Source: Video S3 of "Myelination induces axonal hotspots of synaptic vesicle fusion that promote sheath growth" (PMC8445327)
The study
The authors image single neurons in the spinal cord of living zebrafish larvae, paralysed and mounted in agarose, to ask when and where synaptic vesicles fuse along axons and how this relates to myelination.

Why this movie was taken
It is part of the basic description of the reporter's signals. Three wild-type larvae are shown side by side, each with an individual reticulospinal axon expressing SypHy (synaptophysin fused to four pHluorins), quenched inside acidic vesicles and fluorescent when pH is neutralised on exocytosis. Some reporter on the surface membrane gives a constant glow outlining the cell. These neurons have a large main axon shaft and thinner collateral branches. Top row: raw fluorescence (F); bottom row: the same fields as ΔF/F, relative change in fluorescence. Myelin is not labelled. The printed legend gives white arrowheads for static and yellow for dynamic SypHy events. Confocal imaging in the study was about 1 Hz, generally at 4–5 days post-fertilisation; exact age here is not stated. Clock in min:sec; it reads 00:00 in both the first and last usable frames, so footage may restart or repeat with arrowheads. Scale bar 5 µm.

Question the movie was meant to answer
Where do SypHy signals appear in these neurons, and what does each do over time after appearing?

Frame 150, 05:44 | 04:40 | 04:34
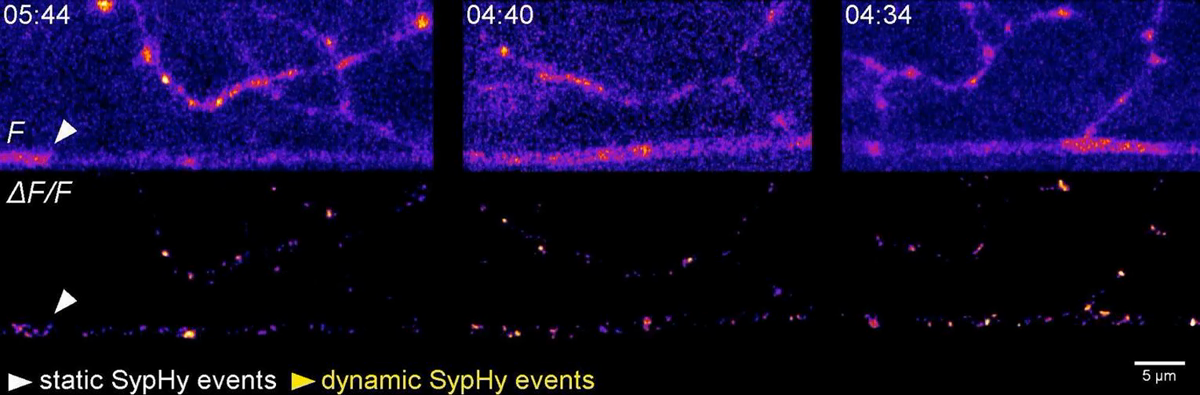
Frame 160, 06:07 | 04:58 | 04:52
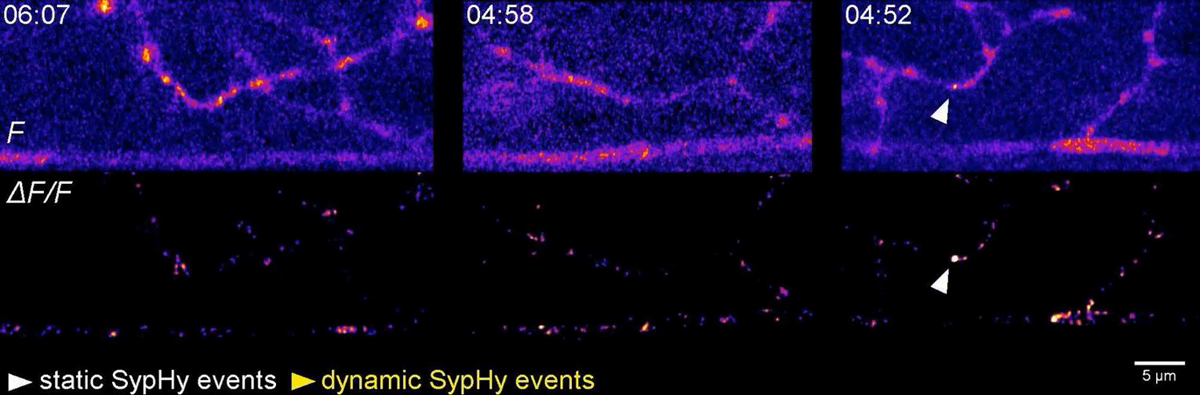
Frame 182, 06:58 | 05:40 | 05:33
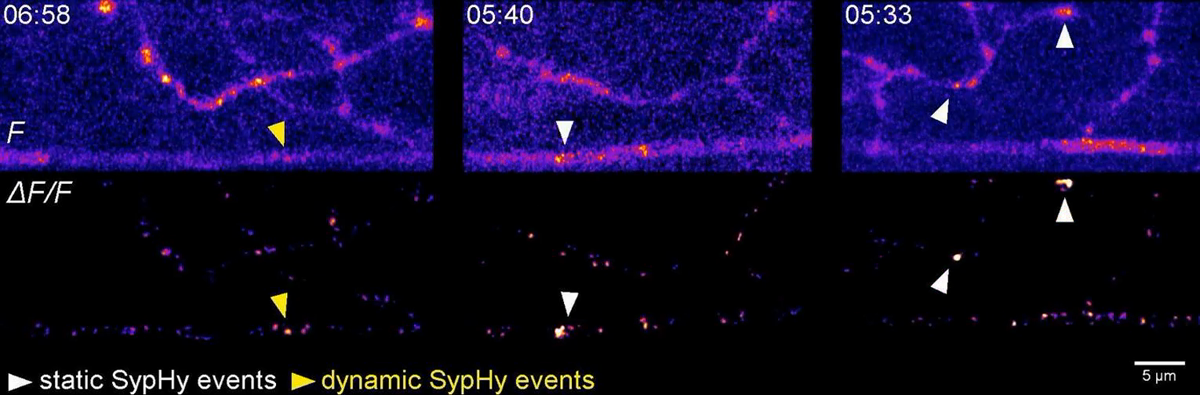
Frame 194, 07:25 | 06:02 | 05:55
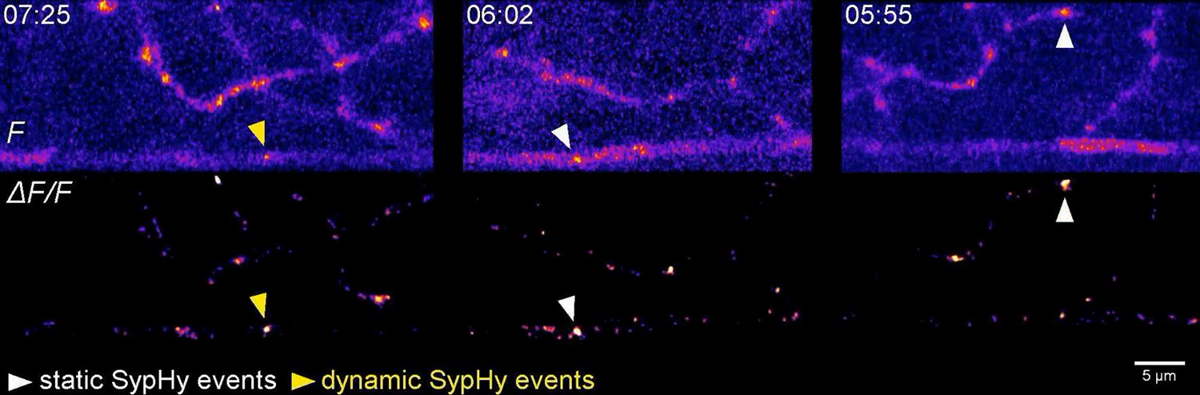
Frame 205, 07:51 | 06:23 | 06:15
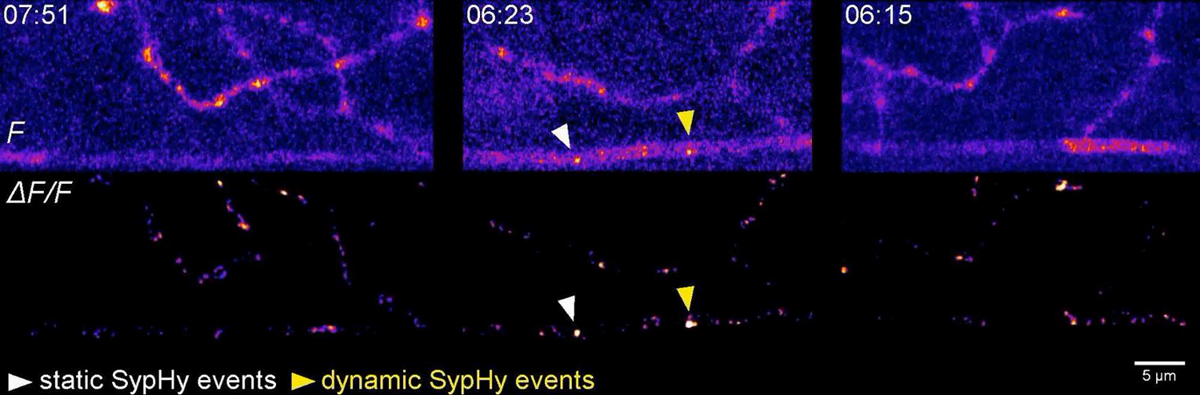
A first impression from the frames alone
One shaft site lights again and again for nearly eight minutes, mostly without a label. A compact F spot stands within about 1 µm of the same place at 04:38, 05:00, 05:40, 06:23, 06:47, 08:12, 08:55, 09:39, 10:42, 11:05 and still weakly at 12:30. ΔF/F is strong at only some of these times, notably 04:38, 09:39 and 10:42. The notes treated the parked signal at 04:38, the unmarked brightening at 09:27 and the labelled event at 10:31 largely as separate episodes, but they appear to share one site. Recurrent fusion onto a trap for exposed SypHy would fit, as would a persistent surface cluster that fluctuates.

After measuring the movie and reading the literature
Vesicle signals keep returning to one axon edge
Over about eight minutes one roughly one-micrometre stretch of a zebrafish axon was bright in four episodes, but only one of the four looks like a clean switch-on in place, so it resembles the release hotspots and pausing carriers that the paper already shows rather than one spot firing again and again.

What could not be tested comes first: Video S3 has no myelin, toxin or vesicle marker on this axon. That the site borders myelin, and that any rise is fusion, are therefore inferences.

In the middle neuron, one end of a bright, reporter-rich stretch of axon was occupied in four episodes from about frame 138 onward. Only one of the four is a clean switch-on in place.

A shaft kymograph, made by inverting the display colours, separates the history. In the first episode a diffuse patch appears to come from the right at frames 130-137 and then parks at the edge for about two and a half minutes. Around frame 221 the edge dimmed. A weak, continuous glow then lasted from 231 to 298 with no sharp start. At frame 303 came an abrupt, unlabelled rise (z=10.6). At frame 337 came the labelled rise (z=5.0), but it fails my strict four-frame test, and a spot lay about 1 µm to its right on the same line at frames 331-333, so it may have moved in. The two rises are centred 0.84 µm apart. Reference points stayed flat and image shift was under 0.9 pixel.

Why this place? In mmc5, where an axonal marker shows myelin, bright SypHy stretches match unmyelinated axon. Three of four marked heminodes have a bright episode, but only one of four has two, and edge brightness ratios overlap those inside unmyelinated stretches. Neuron 3 shows separate episodes at a similar edge. No comparable edge recurrence was seen in mmc2, and fixed bright spots persist in toxin-silenced mmc3. My detector also fired ten times in that silenced axon, and the site's brightness ratio falls within the range of its fixed spots. I therefore make no rate claim.

The paper already covers the main idea. It reports heminodal hotspots, plots border events (Fig. 2A), shows a heminode bright in several episodes (Fig. 4F), and shows one axonal site with two marked SypHy episodes while a vglut1a carrier arrives, parks and leaves (Fig. S1H). It also warns that displaced events appear toxin-insensitive and may be trafficking. PMC6739339 found toxin-sensitive hotspots near sheath ends. What remains is this one site's history.

Verdict: recurrence in a one-micrometre zone is real in 1 axon. A single release point with a trap is not supported. A mix of paused carriers and at least one fusion-like event at a probable heminode fits best, at about 0.6. Full-rate data with a myelin marker would decide.

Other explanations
1. Pausing or shuttling of already fluorescent carriers explains nearly all episodes, about 0.2. For: A appears to move in; D is preceded and followed by a spot about 1 µm to the right on the same line; other puncta move on this shaft; the paper says displaced events appear toxin-insensitive. Against: no incoming streak precedes C; the authors call D static.
2. One persistent surface or endosomal cluster that fluctuates, about 0.12 overall and likely for B. For: weak continuous signal 231-298; fixed spots persist in silenced mmc3; site brightness ratio 1.45 lies within the silenced spots' 1.21-1.50. Against: C is abrupt and 0.90 µm from A.
3. Repeated fusion at one fixed release point feeding a trap (the first reader's favoured idea), about 0.06. For: all episodes lie within about 1 µm. Against: A seems to move in, B has no onset, C and D are separate foci visible together at frames 337-338.
4. Drift, focus, bleaching or overlay artefact, about 0.02. Shift under 0.9 px, reference points flat, arrowheads outside the shaft ROI. Display ΔF/F strength uses a processed, thresholded-looking image, so F was used instead.

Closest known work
Nearest: PMC8445327 (opened; source). Same: heminodal hotspots, border kymographs, a heminode bright in several episodes (Fig. 4F) and a repeatedly active site with carrier pausing (Fig. S1H). Left over: only this site's own history and the 0.84 µm offset between two onsets, in 1 axon.
PMC6739339 (opened, passages): SypHy with bafilomycin shows BoNT/B-sensitive exocytic hotspots along zebrafish reticulospinal axons, puncta mostly near perinodal sheath ends. Same location; differs because signal accumulates over an hour and repeats are not resolved.
PMC3103415 (abstract only): synaptic vesicle and active-zone carriers recruited to the same axonal sites; related to parking, not to myelin.
PMC4341531 (abstract only): secretion of stationary dense-core vesicles; general relation only.

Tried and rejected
Fixed-ROI averaging hid movement, so kymograph and 2-D difference centres were used. The automated detector recovers labelled events (x=118 at frame 186, x=232 at frame 205) but also fires in silenced mmc3 (10 hits at 5 SD, 78 at 3 SD), so its counts are not used as rates. The 97th/10th percentile ratio does not separate the site (1.45) from silenced fixed spots (1.21, 1.31, 1.44, 1.50), nor edges cleanly from interiors in mmc5; bleaching contributes. The site is not the most variable on the shaft (83rd percentile; the maximum is at x=231, a labelled dynamic event).

